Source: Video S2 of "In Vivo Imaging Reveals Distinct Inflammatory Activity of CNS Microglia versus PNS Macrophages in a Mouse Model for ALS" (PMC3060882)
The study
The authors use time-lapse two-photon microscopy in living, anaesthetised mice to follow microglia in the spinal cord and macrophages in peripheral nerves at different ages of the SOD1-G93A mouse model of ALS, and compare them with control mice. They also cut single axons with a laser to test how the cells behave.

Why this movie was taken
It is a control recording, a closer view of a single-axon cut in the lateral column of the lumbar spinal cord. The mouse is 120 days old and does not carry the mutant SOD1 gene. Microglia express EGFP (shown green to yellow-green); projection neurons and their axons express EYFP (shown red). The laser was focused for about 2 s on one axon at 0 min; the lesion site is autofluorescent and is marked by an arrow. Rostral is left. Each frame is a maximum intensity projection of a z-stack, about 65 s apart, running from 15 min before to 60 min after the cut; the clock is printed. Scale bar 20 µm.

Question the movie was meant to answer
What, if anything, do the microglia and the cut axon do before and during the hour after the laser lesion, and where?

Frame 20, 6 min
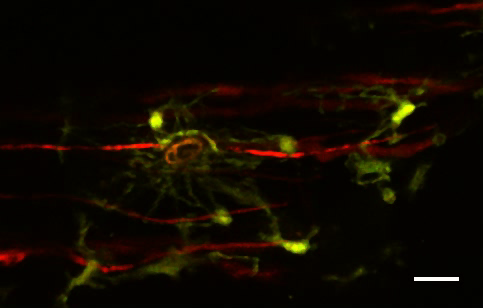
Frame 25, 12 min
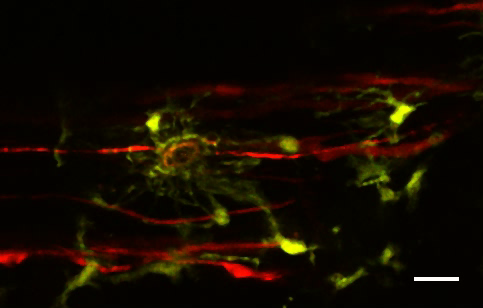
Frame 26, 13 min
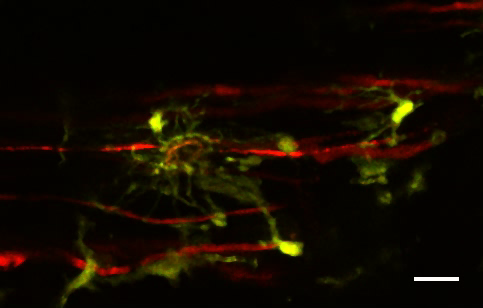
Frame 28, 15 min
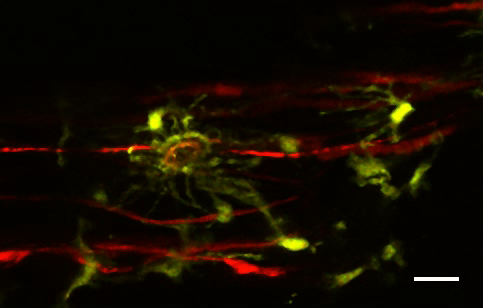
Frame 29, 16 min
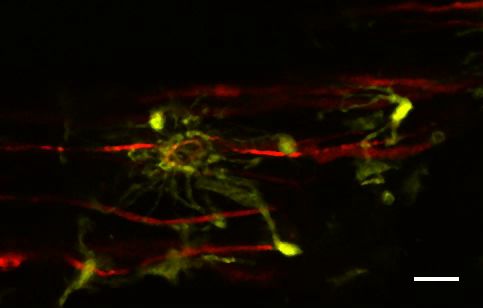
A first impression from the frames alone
Fragmentation skips the near stumps: distant stretches bead first, and the nearby stumps change later or hardly at all. Seen: the caudal EYFP cable beads 50-80 µm away from about 5 min and the rostral cable beads 55-80 µm away from about 10 min. The caudal stump beside the wound stays a continuous bright rod until about 25-26 min. About 25 µm of rostral stump stays bright and unbroken for the hour. Established: acute axonal degeneration is usually described as affecting the stumps on both sides close to the cut. Inference: the near segments may be protected or sealed compartments, for example bounded by nodes or packed with clotted cytoplasm or fixed by laser heat. Distant beading may instead follow a calcium or pressure wave. Unequal focus, or confusion with a second axon on the caudal side, could weaken this.

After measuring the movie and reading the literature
Cut axon leaves bright islands between broken stretches
After a laser cut, the fluorescent contents of a spinal axon break up unevenly: in 4 of 6 readable stumps (3 axons) a short bright rod lasted longer than the axon beside it, but only 1 of 6 showed distant break-up with the wound-side stump left smooth, so this is not a rule.

What speaks against the finding comes first. The strict claim, that distant axon beads while the stump beside the wound stays smooth, holds for 1 of the 6 stumps I could read (3 axons: S2, S7, S8). The tests that could explain it (single-plane stacks, membrane, calcium and node labels) cannot be run on these files.

The one stump that fits is the rostral one in this movie. Axon 10-27 µm from the lesion edge stays a bright rod for the hour, though its tip recedes, and part of it brightens by about 20%. Beyond a dim gap that was there before the cut, axon 44-53 µm away beads from about 9 min; in brightness-matched frames roughness rises from 0.106 to 0.302. At 53-73 µm it rises from 0.087 to 0.221, though focus flickers there.

On the caudal side the reader's 'near stump' is not the wound end. The first 3-18 µm is irregular at 1-4 min and has lost most signal by 5-8 min. The distant thin line changes at the same frame, 20, but weakly, not lastingly, and just after a focus step. The late piece is a rod at 19-44 µm whose main body breaks at 21-25 min; even there both ends change early and only a short core is untouched.

A narrower description survives: a bright rod outlasts the axon beside it in 4 of 6 stumps. In S7 a rod 42-79 µm from the lesion rises to 1.36 times baseline while the stretch nearer the wound falls to 0.03 and the farther one to 0.23; the near flank falls first, and no uncut neighbour was used to normalise. S8 forms a caudal island, undated because of a focus step. The S7 caudal and S8 rostral stumps form none.

The likeliest account is ordinary acute axonal degeneration with a cytosolic label, the axoplasm breaking and gathering unevenly. That the rods are condensed axoplasm is inferred. In laser-cut mouse spinal axons cytosolic GFP breaks up at 16-56 min while the membrane lasts longer (PMC7677840). Thickness and brightness probably hide early beads in the rods. Node boundaries are possible but unlabelled; heat fixation fits poorly.

The source paper reports interruptions and bulb-like swellings at both sides and shows remnants in Figs 2A and 3A; I found no order along the axon. What is left is a small detail of a known process.

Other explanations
1. Calibre and brightness mask early beads in thick, partly saturated segments. For: the rods were the brightest, thickest stretches before the cut, and the caudal rod's ends change early. Against: axon-band saturation is low after the cut (0.1-0.4%), and the S7 rod really persists while its flanks vanish. About 0.4 as a contributor, 0.15 as sole cause.
2. Nodes or paranodes bound the segments. For: a pre-existing constriction beyond the rostral stump, and the caudal rod ends where the axon narrows (x about 300-310). Against: no label; the gap is 16 µm long; it may be a dip out of focus. About 0.15.
3. Laser-heat fixation of the near stump. Against: the caudal tissue nearest the beam fails early; the S7 rod is 42-79 µm away. About 0.05.
4. Focus or registration. For: steps at frames 18/19 and 34 here, apparent steps near frame 20 in S7 and frame 42 in S8. Against: brightness-matched rostral values differ and uncut traces change little. Under 0.1 for the rostral beading; sizeable for the caudal onset and the small caudal distant rise.
5. Second axon on the caudal side: the thin line is continuous with the rod before the cut; a broad blurred cable overlaps it. About 0.15.
6. Calcium or pressure wave: untested; caudal tip change at 1-4 min argues against strict remote-first order.

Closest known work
PMC7677840 (opened), Canty 2020, nearest: laser-cut mouse spinal axons; cytosolic GFP breaks up near the lesion at 16-56 min while the membrane lasts; cytosolic tips retract about 82-85 µm by 30-60 min. Same: preparation, label type, both-sided axoplasmic break-up. What is left as new: persisting bright rods between earlier-broken stretches, and one stump with distant-first beading; neither appeared in the passages read.
PMC5109185 (opened), rat optic nerve crush: fragmentation up to 500 µm from the lesion within hours, scored by total fragment length. No order at tens of micrometres in the passages read.
PMC4437044 (opened): dieback after hemisection over hours.
PMC6588497, PMC4519925, PMC11134632: search results only, not opened. Kerschensteiner 2005 not read.

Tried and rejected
The first kymograph used the wrong row band and was replaced. Raw onset at x 0-45 was rejected as focus-driven; brightness-matched frames used instead. Some automatic traces of uncut axons jumped between structures (third part of the trace); trace C drifts upward slightly and is reported. The caudal near piece could not be brightness-matched. S7 was not normalised to an uncut neighbour. In S7 the near flank falls first (0.66 at frame 7, distant still 0.89-1.03), which goes against distant-first. The S8 kymograph has a focus step at frame 42, so its island onset is not dated. S1, S4, S5 were viewed but not measurable here.

